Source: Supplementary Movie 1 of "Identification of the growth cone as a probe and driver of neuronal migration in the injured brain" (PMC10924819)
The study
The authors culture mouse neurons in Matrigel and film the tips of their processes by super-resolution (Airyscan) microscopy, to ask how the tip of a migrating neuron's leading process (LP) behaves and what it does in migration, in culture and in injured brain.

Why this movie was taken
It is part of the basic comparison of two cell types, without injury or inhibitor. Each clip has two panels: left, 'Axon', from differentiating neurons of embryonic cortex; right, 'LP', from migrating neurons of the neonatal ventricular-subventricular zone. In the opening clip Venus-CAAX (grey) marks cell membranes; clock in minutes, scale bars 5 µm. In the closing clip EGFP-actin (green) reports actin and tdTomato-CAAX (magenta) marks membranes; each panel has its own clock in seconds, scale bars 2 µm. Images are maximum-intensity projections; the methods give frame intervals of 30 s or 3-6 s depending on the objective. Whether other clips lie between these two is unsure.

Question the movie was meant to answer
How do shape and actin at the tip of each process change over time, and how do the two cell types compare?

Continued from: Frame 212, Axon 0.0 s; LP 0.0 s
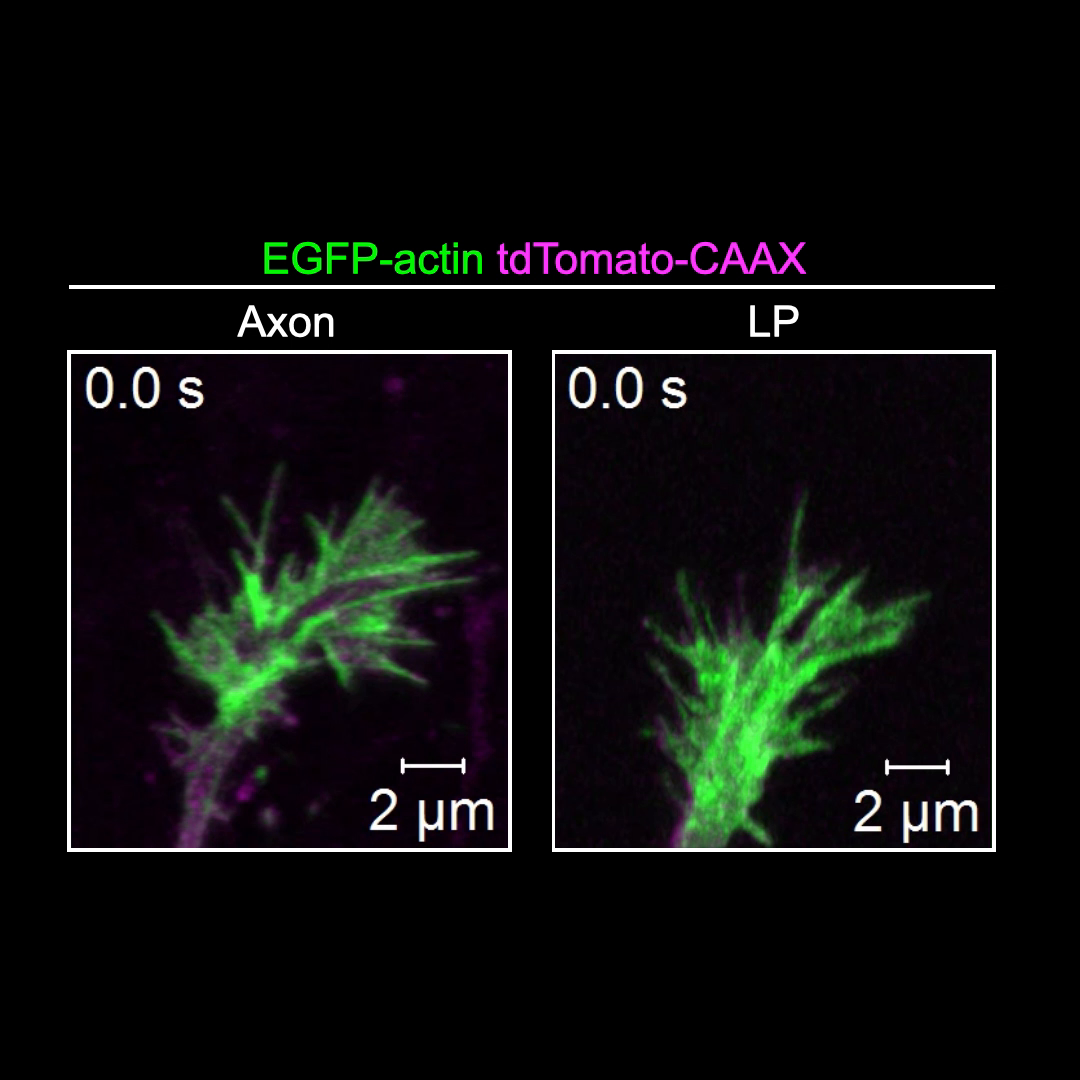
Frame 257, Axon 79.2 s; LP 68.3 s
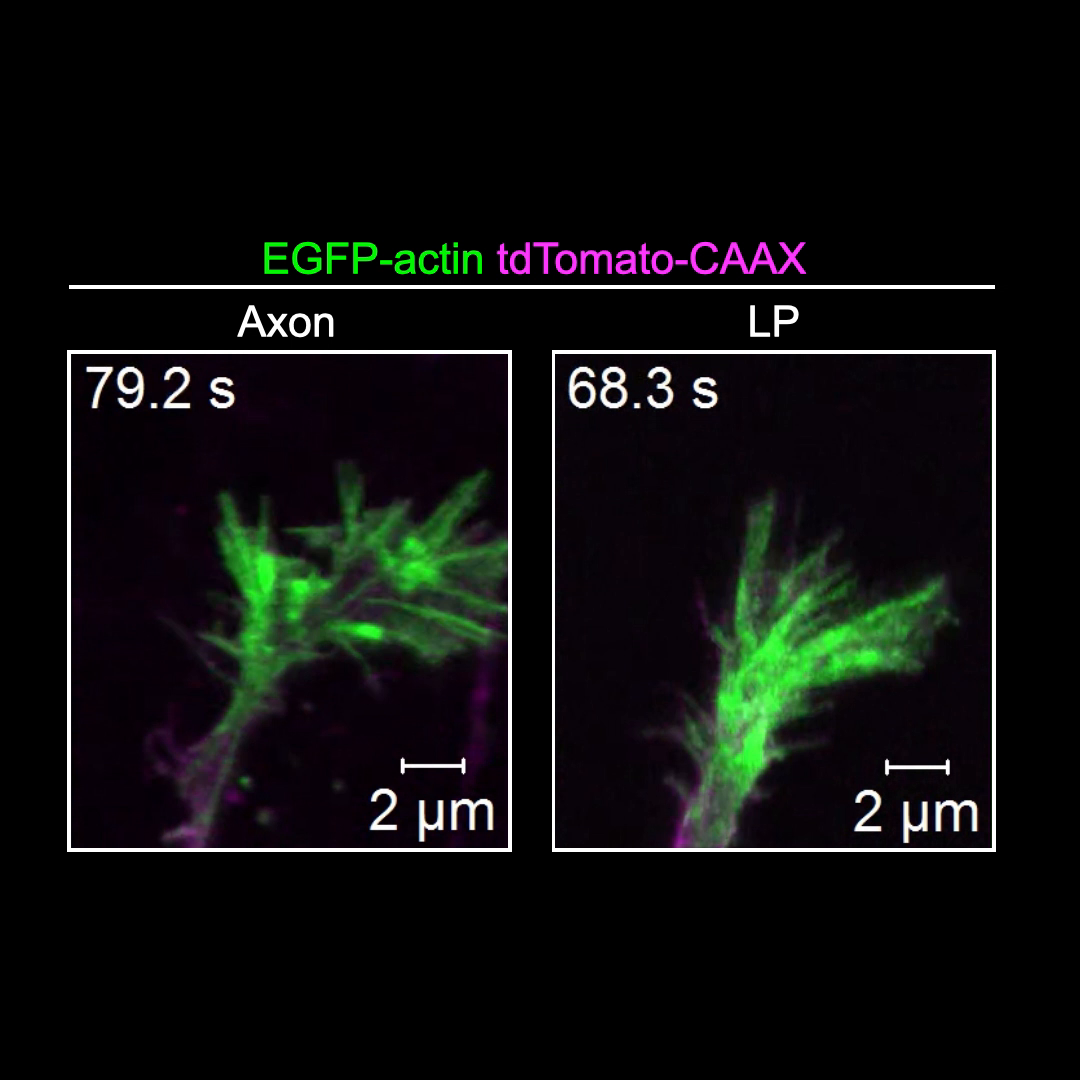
Both tips rebuild their actin within seconds, while the regions behind them narrow. In the axon, the rear-flank sheet withdraws and the dense base thins into a neck. The leading lobe advances at least 1 µm, leaving the imaged area; it fans into a sheet by about 63 s, then splits into bundles. Bright actin clumps come and go at filopodial roots, probably where bundles gather or contract.

In the leading process, actin first concentrates in one lobe by about 23 s as flank filopodia shrink. A thin, actin-poor sheet then spreads beside it, peaks near 55 s, and by 68 s is largely replaced by a spike and finer bundles. Dense actin reappears farther back, consistent with retrograde flow or local assembly; the front gains less than 1 µm.

The thick actin I described running down the process was not a stable link: it thins within about 23 s, exposing membrane-marked shaft, so the contrast with the axon weakens.

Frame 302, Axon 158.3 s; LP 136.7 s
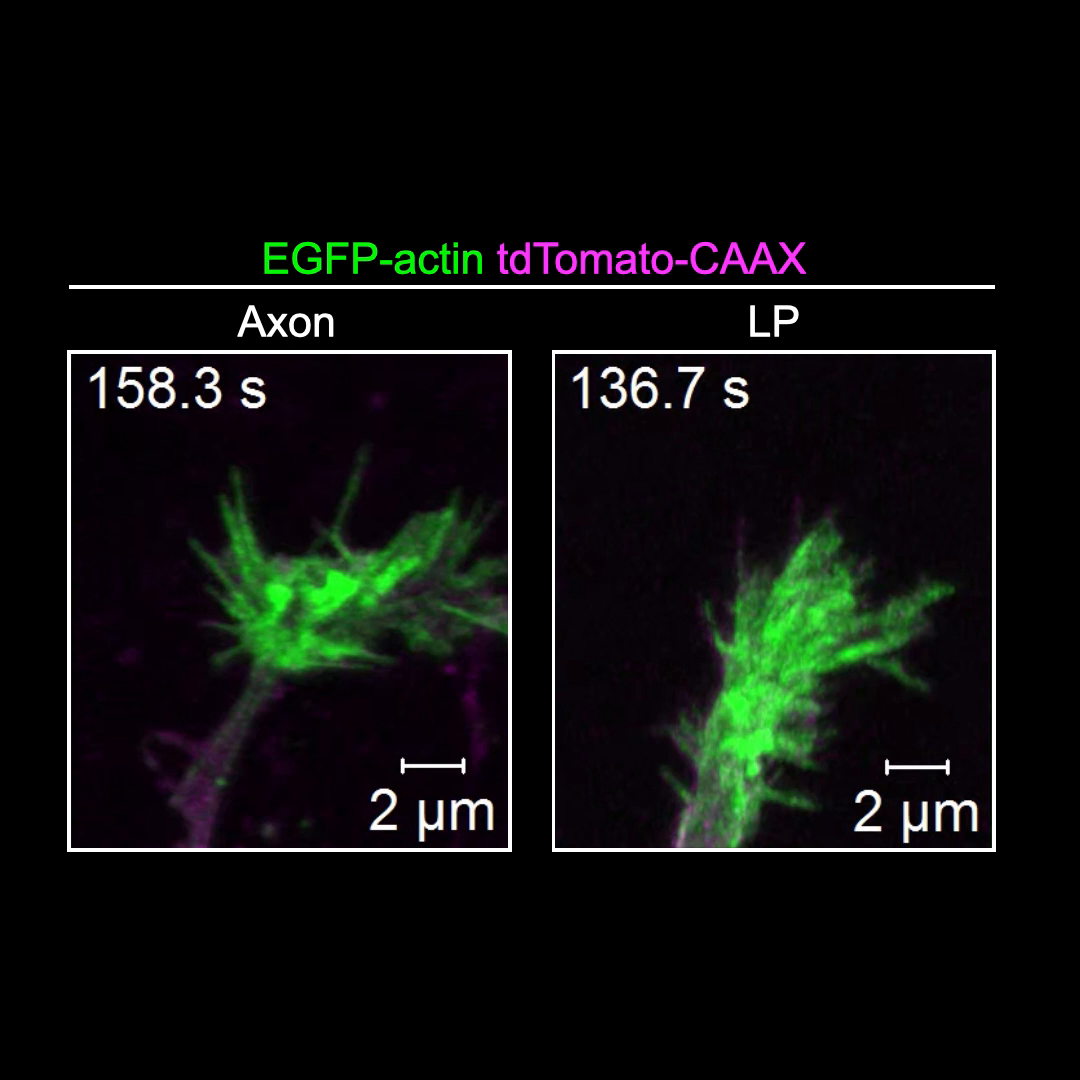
Both tips keep reshaping with little net advance, but they redistribute actin differently. In the axon, actin withdraws from the neck and gathers in the cone, moving the cone's rear boundary forward about 1-2 µm and leaving a thin, membrane-marked shaft. Bright clumps merge centrally by about 105-116 s, separate into radial bars by 132 s, then string out toward the leading lobe, probably as bundles converge and are pulled apart by myosin. The rear flank spreads a sheet by about 132 s, but it collapses into filopodia by 158 s.

In the leading process, actin fills the side lobe by about 91-100 s while the neck thins. The lobe then shrinks to a few bundles as a broad lobe grows along the process axis, and dense actin patches and short lateral filopodia return to the neck by 137 s.

My view that the contrast had weakened was premature: the leading-process neck refills with actin about once a minute, although so few repeats do not establish a rhythm, while the axon's neck empties. Rearward flow or fresh local assembly could supply it.

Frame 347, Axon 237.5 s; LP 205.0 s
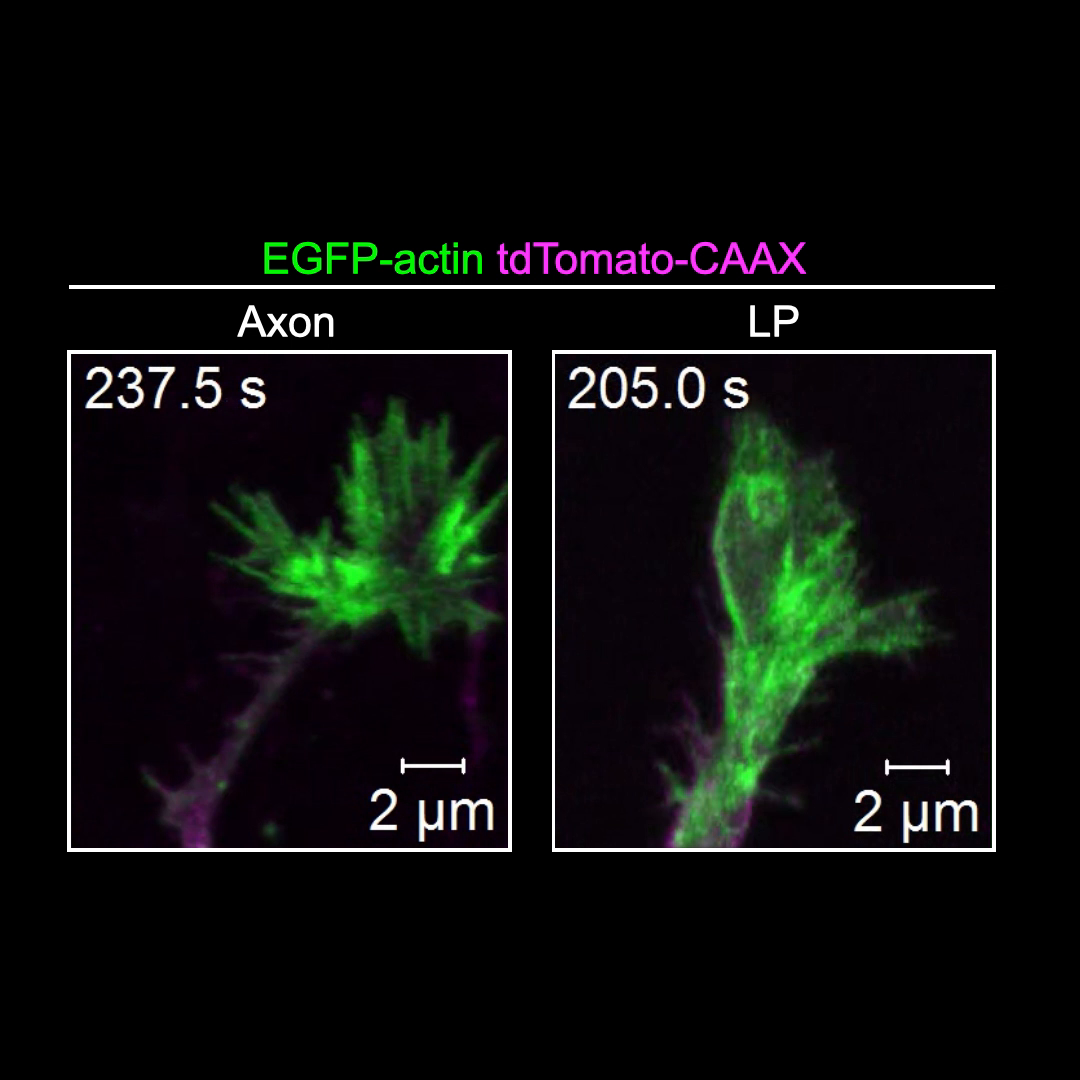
Both tips now advance behind newly assembled sheets. The axon's leading lobe swings forward and opens into a rounded lamellipodium by about 185 s, then by 238 s breaks into radial bundles reaching about 3 µm beyond its earlier edge. The base moves up about 1.5 µm, leaving a thinner, membrane-marked shaft with short filopodia. The fan's centre becomes actin-poor, perhaps as actin disassembles there and microtubules enter.

The leading process gains about 3 µm, its clearest advance in this clip. From about 160 s a thin sheet grows at its apex, and a sharp actin cable forms along one flank by 169-182 s. The cable may be a bundle stiffening the edge or an upturned fold, which the projection cannot separate. By 205 s actin curls into a loop behind the new front, probably a ruffle.

The process's neck narrows and loses most of its dense patches without clearly refilling by 205 s, weakening the once-a-minute pattern I suggested, although it still holds more actin than the axon's shaft.

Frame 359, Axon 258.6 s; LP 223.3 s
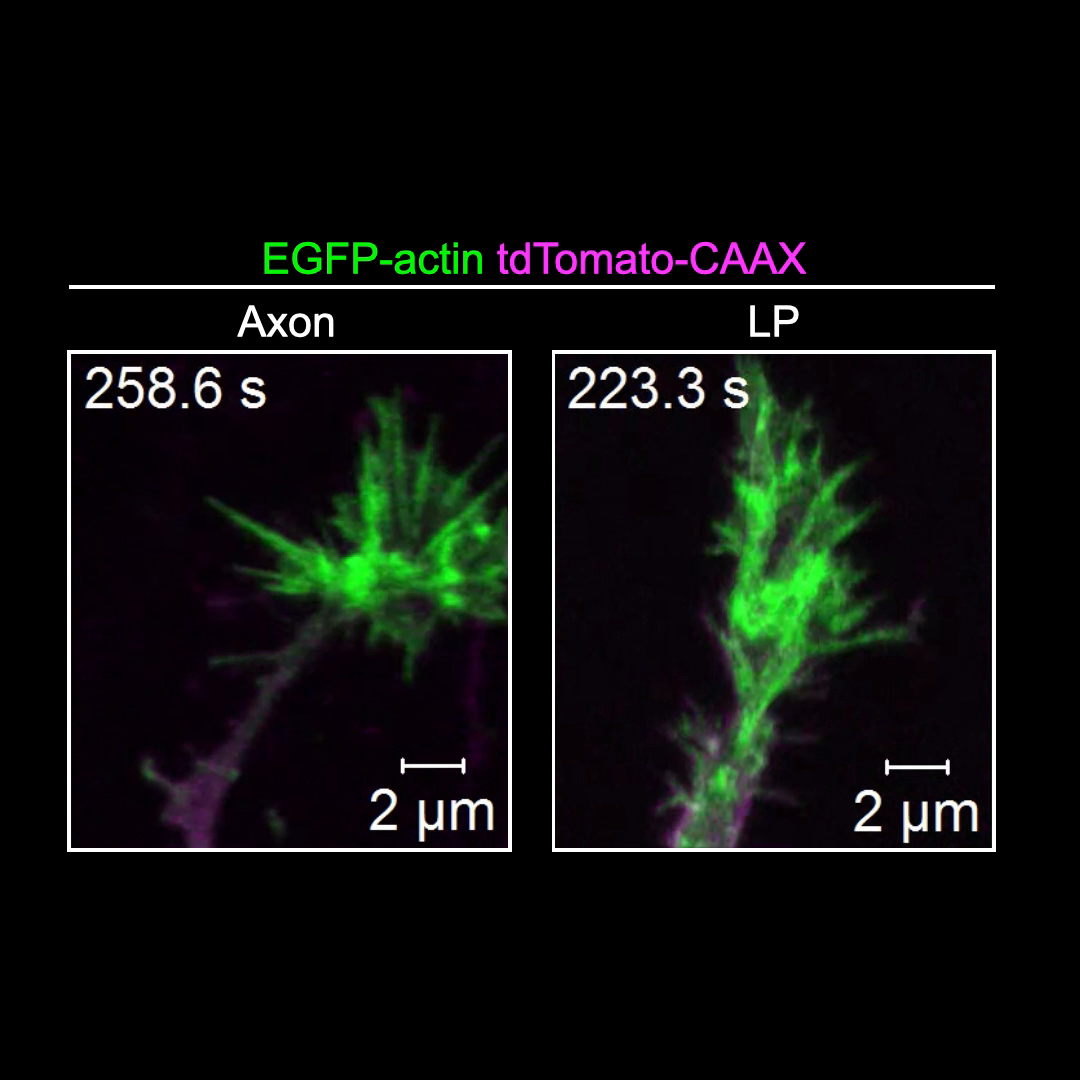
Both tips turn sheets back into bundles while actin gathers at their bases. In the leading process, the actin loop is gone by 209.6 s, one frame later, and a bright curved band lies about 2 µm behind its place. By 223 s this band has moved about 1 µm farther back into the dense central mass. A ruffle folding back would explain so fast a shift, but the loop could equally have dissolved as actin assembled near the spikes already there. The apex gains at least 1.5 µm more and leaves the imaged area by 214 s, becoming a spiky brush. The flank cable breaks up and the edge sprouts short filopodia, so it was no lasting stiffener. The side sheet shrinks to one filopodium, and the fan's base narrows to a thin neck, probably future shaft.

In the axon, the front holds nearly still. Its rear lobe collapses into a long filopodium, and bright actin forms a belt across the cone's base, consistent with retrograde flow and myosin contraction. The belt fills part of the actin-poor centre, so my suggestion of microtubule entry there is weakened.

Overall, the two tips share growth-cone-like actin behaviour; neck actin differs less consistently.

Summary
Both tips move by actin-driven protrusion: sheets spread, gather into filopodia and withdraw, and forward progress lasts only when the tip's base narrows into new shaft. In the membrane clip, the front of the axon's growth cone moved about 18 µm, nearly all by 15 min, and its base followed until about 17 min. It advanced fast at 0-7.5 min, paused, surged at about 13.5 min, stalled as its shaft went slack, lost 2-3 µm by 30 min, then partly recovered as the shaft straightened by 34.5 min. From about 27 min a membrane lobe grew from its proximal bend and became a thin strand leaving the view.

The leading-process tip advanced about 9 µm, switching between fan, brush and two lobes and launching a side branch at its neck. Its soma elongated, then its rear moved about 6 µm in all, in small bursts (15.5-17.5 and 23.5-28 min) without a nuclear jump. A neighbour's filopodia touched the rear from about 8 to 16 min.

In the actin clip, other cells' tips rebuilt actin within seconds. Actin gathered in the axon's cone as its neck emptied by 158 s. The leading-process tip spread a sheet from 160 s, and an actin loop near its front was replaced by a band farther back by 210 s.

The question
Partly answered. Both tips are dynamic, alternating between lamellipodia and filopodia over minutes (0-34.5 min), with actin bundles and meshwork reorganizing over seconds (158.3 and 258.6 s for the axon; 136.7 and 223.3 s for the leading process). Shape and actin behaviour therefore look alike, supporting a growth-cone-like leading-process tip.

Differences are less secure. The axon's cone travelled farther in the membrane clip, and its neck lost actin more completely (compare 158.3 s with 136.7 s). With one cell per type in each clip, the movie cannot establish typical rates, and it does not show whether the tip pulls the soma. Both actin-labelled tips also leave the imaged area.

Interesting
1. The leading process's folded neck stays nearly fixed in the gel (0, 21.97 and 34.52 min) while the tip moves away and the soma approaches. The process may grow at its tip while the soma moves into a stationary shaft. Moderately sure; new folds could form at the same place. Test by tracking photoconverted membrane and gel-embedded beads.

2. The axon's shaft goes slack while its cone stalls (22.46 min), its bend puts out a lobe (29.95 min), and the shaft straightens as the tip recovers (34.48 min). Shaft lengthening and tip traction may be partly uncoupled. Fairly sure of the slack, unsure of the cause. Test with traction-force imaging and local inhibition of microtubules or adhesion.

3. In the leading process, the actin loop at 205.0 s gives way within one 4.6 s frame interval to a band about 2 µm farther back. If it is the same structure, it moved at about 25 µm/min, against about 5 µm/min for retrograde flow in sensory-neuron lamellipodia, which can also lift off the surface (PMC4713067). A ruffle folding back, or loss and new assembly, fits better than flow alone. Low confidence from projections. Test with fast volumetric imaging and actin speckle tracking, with and without Arp2/3 or myosin inhibitors.

